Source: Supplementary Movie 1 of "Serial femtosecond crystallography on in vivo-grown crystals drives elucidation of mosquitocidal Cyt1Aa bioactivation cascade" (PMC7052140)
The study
The authors examine Cyt1Aa, a protein toxin that the bacterium Bacillus thuringiensis israelensis makes as tiny crystals and that is used against mosquito larvae. They study its structure and, in cultured insect and mammalian cells, how it acts on cells.

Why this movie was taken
It is the no-toxin control for the live-cell experiments. Sf21 cells, an adherent insect line from Spodoptera frugiperda, are exposed only to FITC-labelled dextran (1.4 nm, given as a radius in the methods). A companion movie shows Sf21 cells with the same dextran plus activated toxin. Green is the fluorescence of the FITC-dextran added to the medium; the cells themselves carry no stated label. Laser scanning confocal microscope, 488 nm excitation, single panel. The printed clock runs from 00 h 00 min to 00 h 19 min. The methods describe successive series of 100 frames over a 20 min run, at a rate written as "1.2 s−1"; whether playback is evenly spaced is not stated. No scale bar is visible in the first and last frames.

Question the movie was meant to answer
Without toxin, where is the fluorescent dextran relative to the cells, and do the cells' shape, size or fluorescence change over about 20 min?

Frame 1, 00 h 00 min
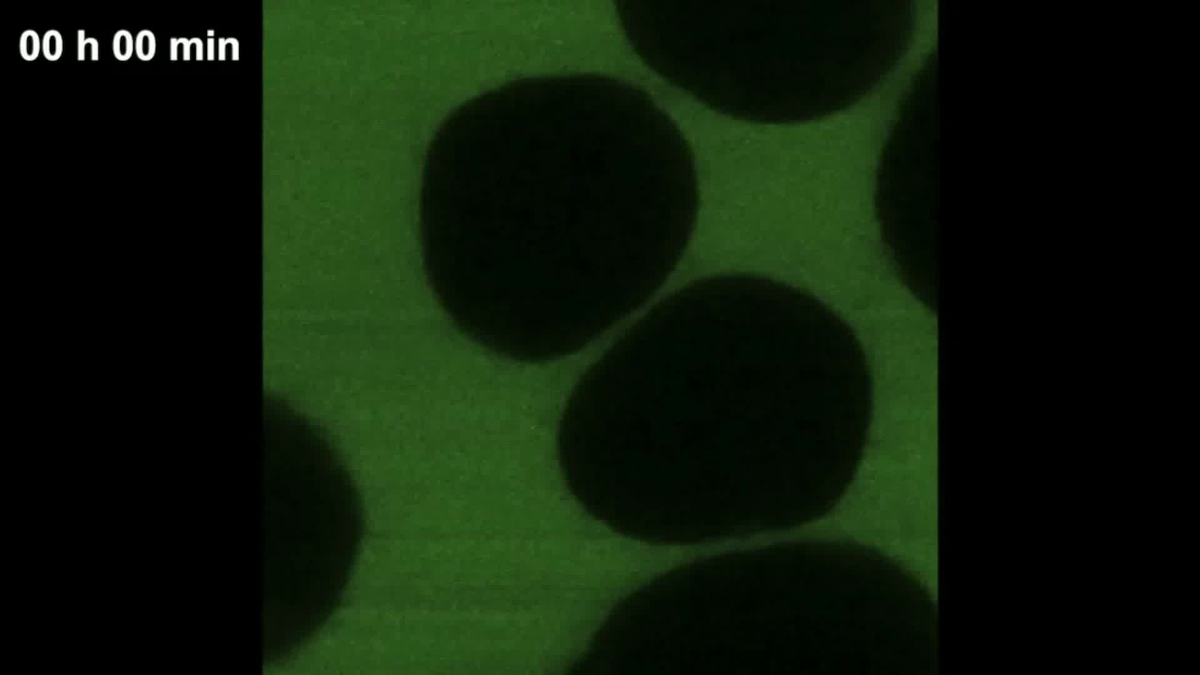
Sf21 cells, an insect line, sit in medium containing FITC-dextran, a water-soluble sugar polymer of about 1.4 nm radius that serves as a probe of membrane integrity. An intact plasma membrane keeps it out, because the lipid bilayer will not dissolve such a hydrophilic molecule and ion channels are too narrow for it. The normal way in is fluid-phase endocytosis, which would trap small sips of medium in vesicles rather than fill the cytosol. Ion pumps and channels also hold the cell's osmotic balance, and so its volume. Cyt1Aa is known to attack membranes; a large enough breach would let dextran into the cytosol, and ion leakage could swell the cell. Here no toxin is present, so the run tests whether untreated cells stay sealed and keep their size during about 20 minutes of dextran and laser exposure.

At the start all six cells, four of them cut by the field edge, exclude the dextran: their interiors are nearly black while the medium is evenly labelled. Dextran also reaches the narrow clefts between neighbours, which look dimmer probably because optical blur mixes them with dark cytoplasm. The cells are rounded and smooth, with no blebs and no obvious dextran-filled vesicles, consistent with intact membranes.

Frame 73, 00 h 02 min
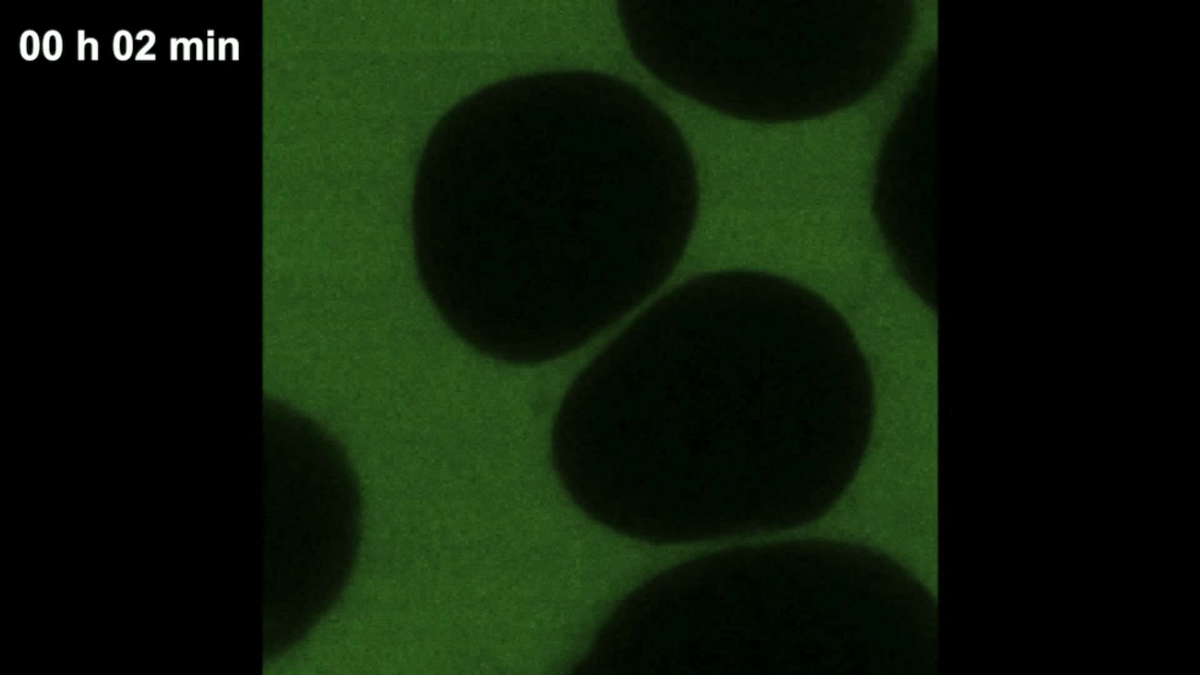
The Sf21 cells keep their membranes sealed through the first two minutes: their interiors stay as dark as at the start, and the medium around them keeps its dextran signal. This is informative because a polymer this small should diffuse across a cell's cytosol within seconds, so an open breach large enough to pass it would probably have begun to show by now. No dextran-filled vesicles are visible either, so any endocytic uptake is below what this view can detect.

The two central cells are not perfectly static. Their outlines creep outward by a few percent, mostly on the flanks facing open medium, and the cleft between them narrows slightly. The change is gradual, while the left-hand and upper neighbours barely move or recede slightly, so a uniform swelling of all cells is unlikely. Slow spreading or cortical actin reshaping is probable, but one optical section cannot exclude mild swelling or a small focus shift. No blebs appear.

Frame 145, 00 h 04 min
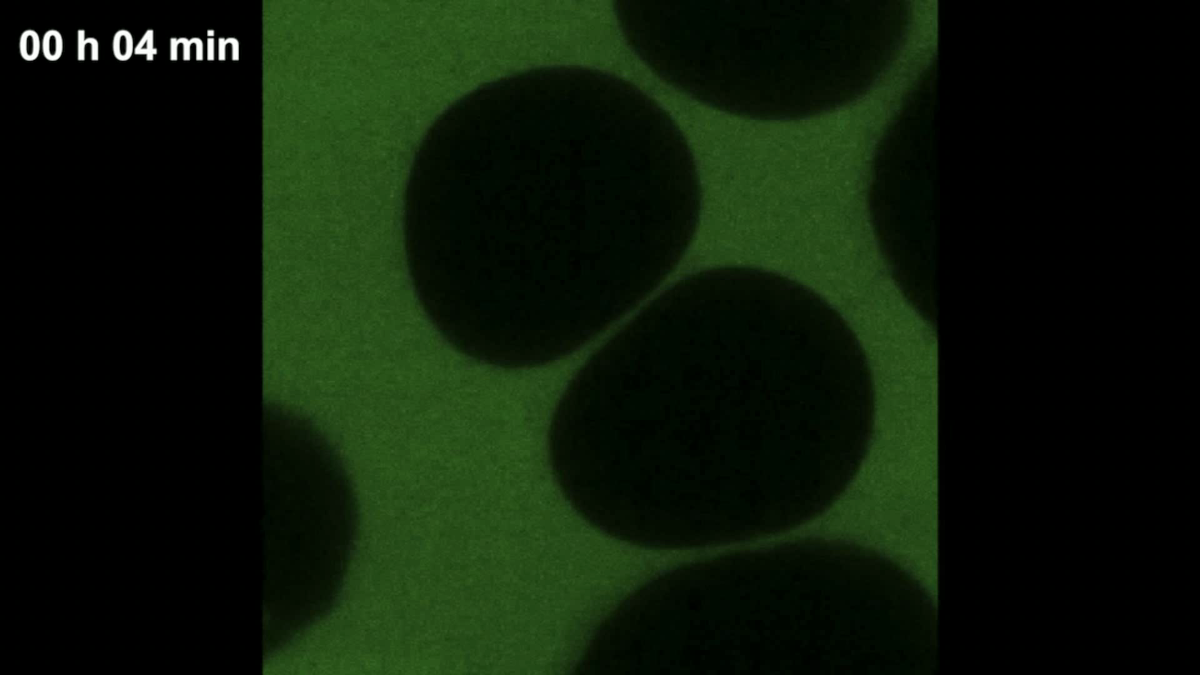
The Sf21 cells still keep dextran out at four minutes. Their interiors stay as dark as before and no labelled vesicles appear, so neither an open breach nor visible endocytic loading has developed.

The two central cells keep enlarging slowly in section. The upper one gains roughly 3–4% in width and height, mostly toward open medium, and the lower one gains less and loses the slight corner on its lower flank, becoming more smoothly curved. The right-hand cell also edges outward, while the left-hand cell recedes a little.

This smooth rounding weakens my earlier preference for active spreading, which would more likely produce uneven, protruding margins. Mild swelling by water entry is possible without dextran entry, since water crosses membranes that exclude the polymer. Relaxation of cortical actomyosin tension could also round the outlines, but the cells' unequal changes could equally come from focus drift through cells of different heights, so volume gain remains unproven.

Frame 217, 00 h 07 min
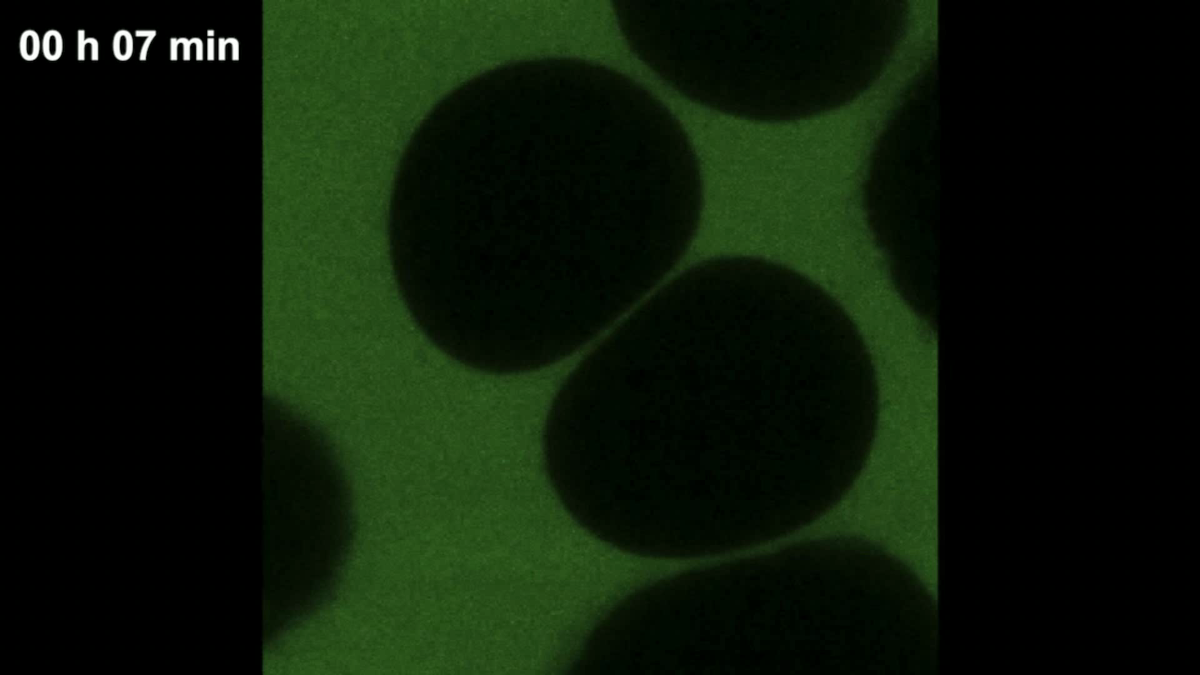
The Sf21 cells remain sealed to dextran at seven minutes, with interiors still dark, yet the two central cells keep enlarging in section. The upper one widens and lengthens by about 5%, pushing mainly into open medium. The lower one gains about 3% in width and 7% in height, and their shared cleft tightens while still holding a thin line of dextran. Growth is not perfectly smooth: just before five minutes both central outlines step outward together, by about 1.5% in diameter from one frame to the next, and the cut neighbours shift with them. So simultaneous a step is probably a pause between recorded series, or a small refocus, rather than a cell event. Between such steps the upper cell's mean diameter rises by about 1.5% of its starting value per minute.

If the cells expanded equally in all directions, the upper one's gain in this interval would mean roughly 15% more volume, part of it hidden in that step. Slow water entry, perhaps from osmotic mismatch or light stress, could do that without admitting dextran. Flattening onto the substrate at constant volume would look similar in one plane. The left-hand cell loses nearly a tenth of its visible section and its margin blurs, while the upper neighbour barely changes, so focus drift also remains possible. The right-hand cell edges outward and its margin looks slightly uneven, possibly small surface ruffles, but no distinct bleb forms.

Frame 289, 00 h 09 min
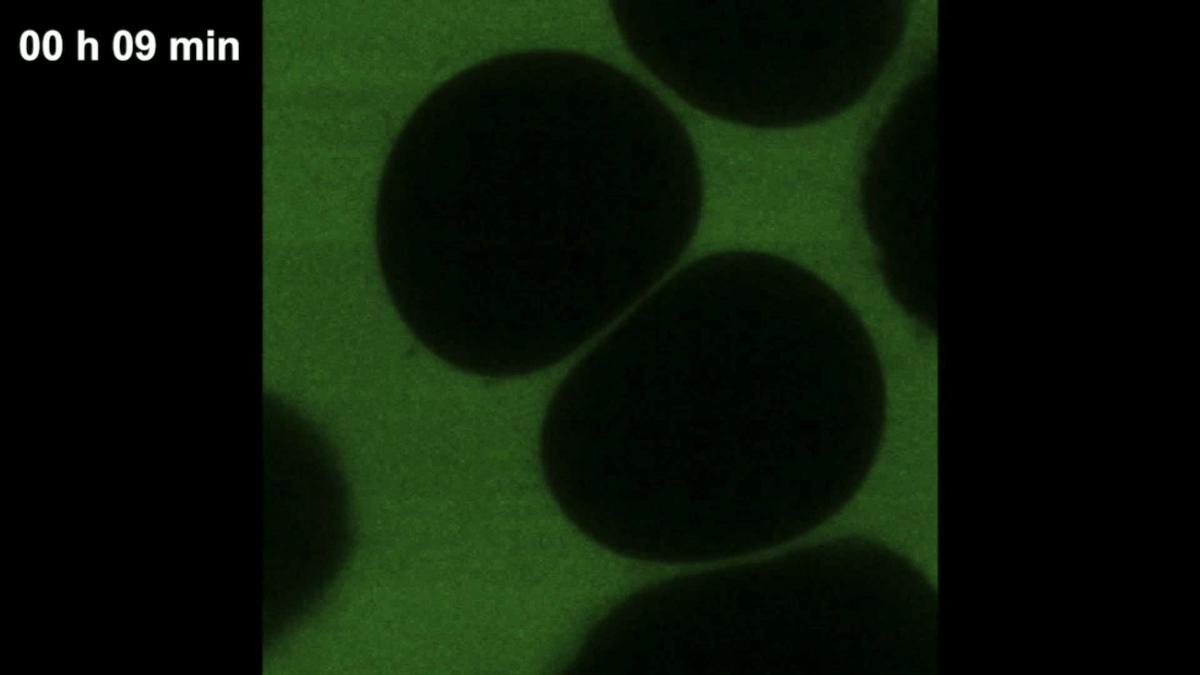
The Sf21 cells still exclude dextran at nine minutes. Their interiors stay dark while both central cells continue to enlarge in section, each by about 3–4% in width and height. Part of this, up to 1% in diameter, comes as a second small step shared by both cells late in the interval, again probably a recording break or refocus; the rest is slow and continuous. The upper cell's contact-side flank hardly moves, so it gains mostly toward open medium, and the cleft between the pair still carries a thin line of dextran.

The upper neighbour, nearly still before, now also edges outward, and this begins before the step, so enlargement is less confined to the central pair. This modestly favours shared slow water entry, although flattening or focus drift would also affect several cells. If the growth is equal in all directions, surface area rises about 7% in this interval. Isolated lipid membranes tend to rupture at 2–4% area strain, whereas plasma membranes can deform far more by drawing on stored area (PMC8564416), so the cells would probably be unfolding stored membrane, which could explain swelling without leakage.

Faint dextran-excluding specks appear beside the upper cell, perhaps fine protrusions cut across or loose debris, but no bleb is evident.

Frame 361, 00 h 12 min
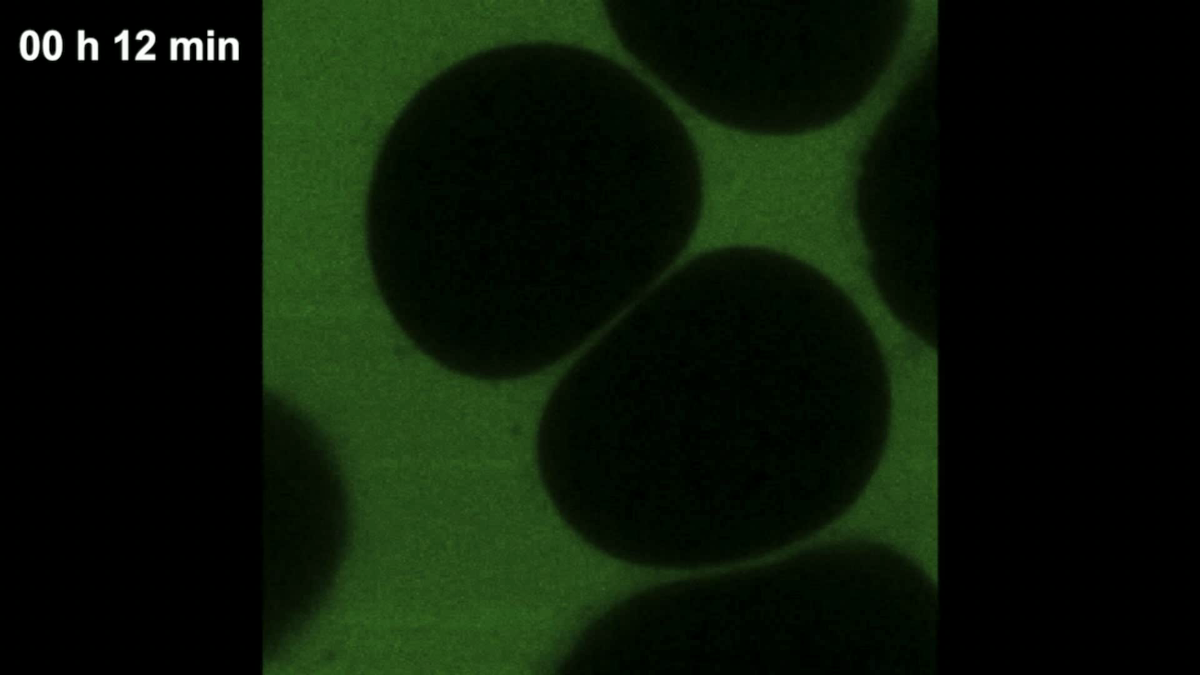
The Sf21 cells still exclude dextran at twelve minutes, and the two central cells keep growing in section, by about 3% in width and height, smoothly and with no step in this interval. Their interiors stay dark and no labelled vesicles or blebs appear. The upper neighbour and right-hand cell also edge outward, while the left-hand cell recedes a little further until about ten and a half minutes, then returns to where it was at nine. Beneath the lower central cell, the neighbour's facing margin shifts back a little as that cell advances, with dextran still in the cleft.

The central cells' edges have stayed about equally sharp, so their membranes probably stand nearly vertical here and focus drift should barely change their outlines. This makes drift a weaker explanation for the pair; slow swelling or flattening remains likelier. The left- and right-hand cells' margins are blurrier than at the start, so their outlines are less trustworthy. Many animal cells counter swelling by releasing potassium, chloride and organic solutes, with water following. No shrinkage or plateau is visible, so any such response is not yet winning.

The speck beside the upper cell stays at nearly the same distance from the membrane as the cell expands, which suits a fine protrusion or attached material better than freely drifting debris.

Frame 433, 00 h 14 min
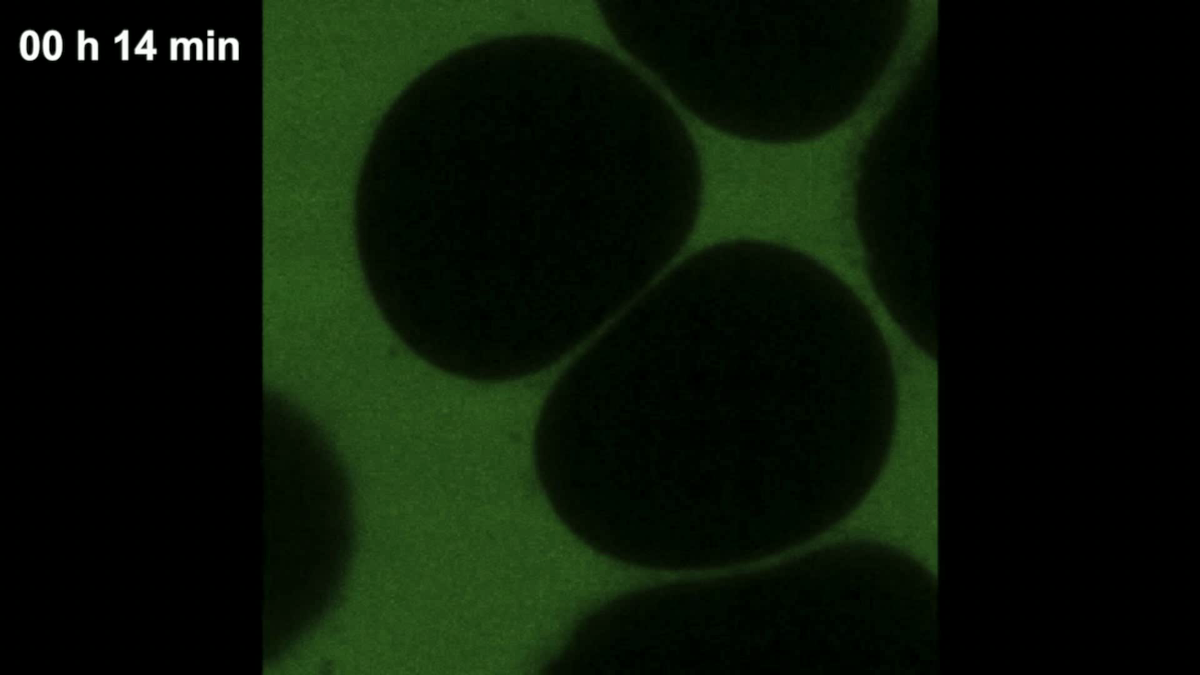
The Sf21 cells remain sealed to dextran at fourteen minutes, with dark interiors and no visible labelled vesicles, while both central cells expand by about another 3% in width and height. The growth continues with no plateau that would suggest volume recovery, interrupted only by a small outward step of about 0.6% in diameter just before the end. All four cut neighbours now edge outward somewhere too. The left-hand cell, which had been receding earlier, regains much of its ground in that same step, so its advance is weak evidence for a shared cause such as slow water entry or flattening; a recording break or refocus could produce it. The upper and right-hand neighbours advance gradually, which supports a shared process better.

Over the run, the upper central cell has gained about a fifth in mean diameter. Equal growth in all directions would add well over half to its volume, so "mild swelling" may have been too modest; flattening would require much less. Such swelling would need membrane from folds or added vesicles, since lipid stretch alone cannot supply it.

One speck stays beside the upper cell as its margin advances, as attached material or a fine protrusion would.

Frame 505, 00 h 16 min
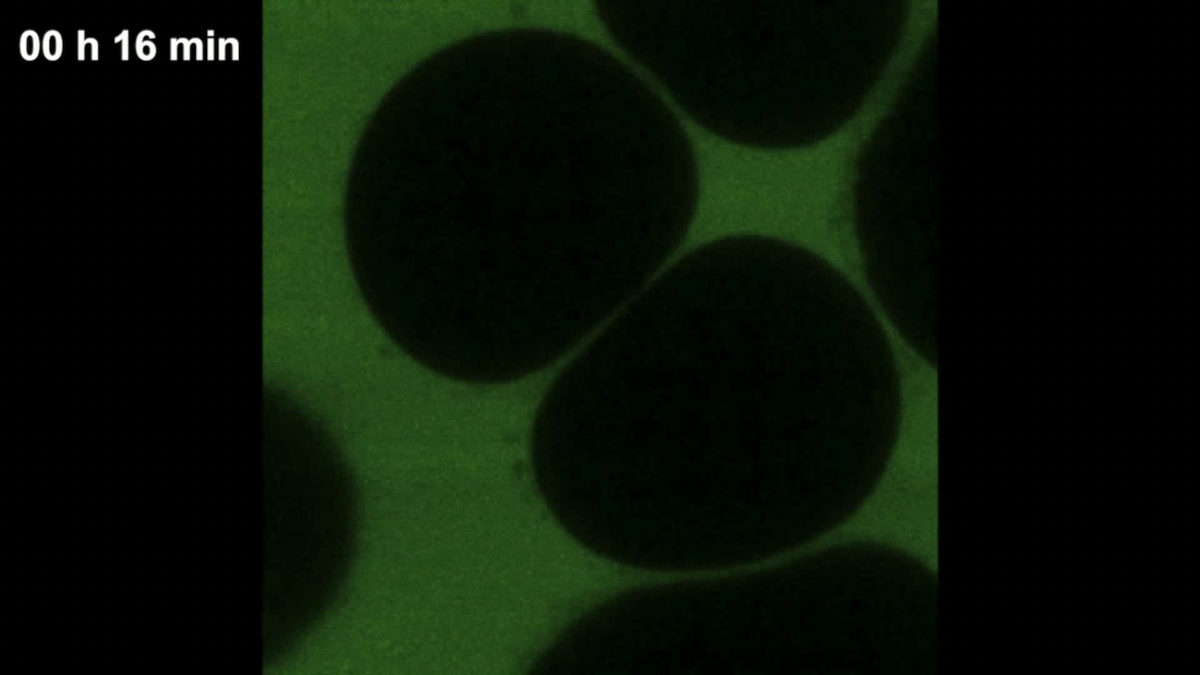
The Sf21 cells still keep dextran out at sixteen minutes, with dark interiors, no visible labelled vesicles and no blebs. Both central cells enlarge gradually by about another 2% in width and height, with no step in this interval. Leaving the earlier steps out, the upper cell's mean diameter was rising by about 1.5% of its starting value per minute soon after five minutes and is now rising by about 1.1%, and the lower cell slows similarly. Slowing in diameter need not mean slowing in volume: a larger sphere gains less diameter for the same added water. If growth is equal in all directions, the upper cell is still adding roughly 5% of its starting volume per minute, close to its earlier pace. That gives little sign of an exhausted osmotic drive or of volume regulation; flattening could slow in this way too.

Crowding now helps shape the cells. The upper neighbour advances toward the upper central cell, whose contact-side flank recedes slightly while its free side moves into open medium. Their facing flanks look flatter, probably because the cells press on each other, yet dextran still lines the clefts, so their membranes remain separate. The right-hand cell and the lower central cell also converge, leaving only a thin dextran line between them. The bottom neighbour also spreads along its free shoulder.

The speck beside the upper cell again moves outward with the margin, favouring attached or pushed material.

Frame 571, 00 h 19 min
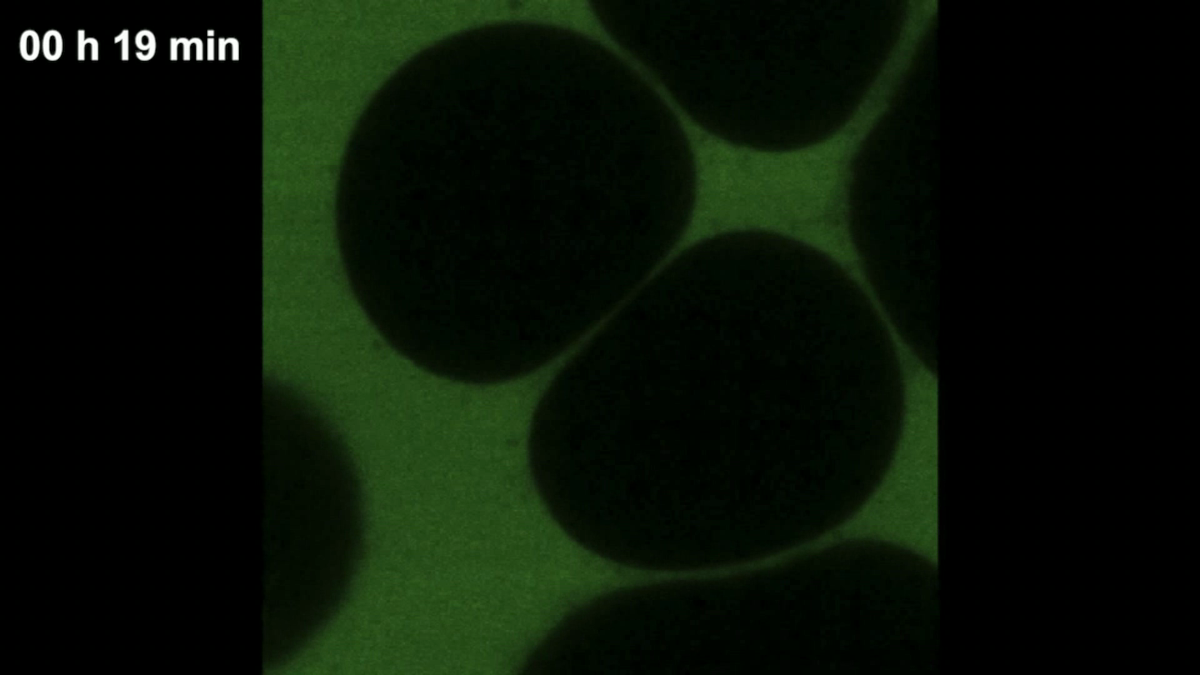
The Sf21 cells finish the run still sealed to dextran, with dark interiors and no visible labelled vesicles or blebs, but they are still enlarging. Both central cells gain about another 1–2% in width and height. Their diameters rise a little more slowly than in the previous interval, about 1.0% of the starting value per minute for the upper cell against 1.1%, and no volume recovery is visible. The left-hand, right-hand and bottom neighbours still edge into open medium, while the upper neighbour nearly stops where cells crowd it. Dextran-lined clefts persist, including the narrow one between the lower central cell and the right-hand cell.

The upper central cell is now about 30% wider than at the start, or a quarter larger in mean diameter. Equal growth in all directions would nearly double its volume, probably through water entry from osmotic mismatch or light stress. Flattening could explain much of this without volume gain, and a single section cannot separate the two.

For this control, lasting dextran exclusion argues against membrane breaches large enough to pass the probe. Slow enlargement occurs without toxin. In the companion movie, the toxin-treated cell enlarges less than these cells over its first seven minutes, then fills with dextran within seconds, so dextran entry, not gradual enlargement, is the evidence of toxin damage.

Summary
Intact Sf21 plasma membranes exclude FITC-dextran, a hydrophilic polymer, while still letting water cross. The dextran therefore reports large breaches but not changes in water content or small ion leaks. From 0 to 19 min, all six cells stay dark inside, with no visible labelled vesicles or blebs, and dextran persists in the narrow clefts between them.

The cells are not static. By 4 min the two central cells are rounder and slightly larger in section. The upper one is about 18% wider than at the start by 9 min, 25% by 14 min and 30% by 19 min; the lower one ends roughly 20–25% larger across. Most of this growth is continuous, but near 5, 9 and 14 min both outlines step outward together by about 0.5–1.7% in diameter, probably at breaks between recorded series or small refocusing. Their free flanks advance into medium, and contact flanks flatten as cells crowd. The right-hand and upper neighbours also advance; the left-hand cell loses about a fifth of its visible section by 10–11 min, then ends about 10% above its start. Slow water entry is a plausible cause, with flattening at constant volume the main alternative. Focus drift may contribute, especially at the left- and right-hand cells, whose margins blur; the central cells' edges stay sharp.

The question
Without toxin, dextran stays in the medium and the intercellular clefts. Cell interiors show no gain in fluorescence from 0 to 19 min; the central cells even dim by about a quarter while the medium dims by under a tenth. The movie therefore answers the location and fluorescence parts clearly for these six cells. In the companion movie the toxin-treated Sf21 cell stays dark for about 7 min, then fills within seconds, so this view can show entry when it happens.

Size and shape are answered partly. Comparing 0, 9 and 19 min, both central cells enlarge in section, become rounder on free sides and flatten at contacts. A single optical section cannot show whether volume rose. The control argues against dextran-sized breaches, but not against smaller leaks, and "no toxin" does not mean "no change" here.

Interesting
1. Enlargement without dextran entry. This could be osmotic swelling, perhaps from the medium or light stress. The toxin-free NIH cell of the other control movie also enlarges in section late in its run, so a shared effect of medium or imaging is possible. The interiors' dimming mildly favours cells growing taller over flattening, which should bring bright medium closer to the section, though fading of the cells' own fluorescence or refocusing could also dim them. I am confident of the larger sections, but only moderately of swelling. Z-stacks with a membrane dye would measure volume; varying osmolarity and laser dose, with an unilluminated control, would separate causes.

2. Timing of growth. Apart from the steps, the upper cell's mean diameter rises by about 0.5% of its starting value per minute at first, about 1.5% soon after 5 min and 1.0% at the end. If growth is equal in all directions, the late slowing is mostly geometric, with volume gain falling only from about 5% to 4.5% of the starting volume per minute. The slow start and sustained gain fit a single dilution of the medium poorly. With the measured Sf21 water permeability (PMC3762842) and an assumed 15–20 µm cell, I estimate that water would equilibrate over several minutes, fastest at first. Continuing solute gain, such as a small ion leak outpacing the pumps, is a better guess, with low confidence. Longer imaging with ion-channel blockers or altered sodium would help.

3. Indentation of the bottom neighbour. Its flank becomes concave by 14–19 min as the lower central cell bulges toward it, perhaps because pressure or cortical stiffness differs. The shape is clear, the cause uncertain. Atomic force microscopy and 3D imaging could test this.

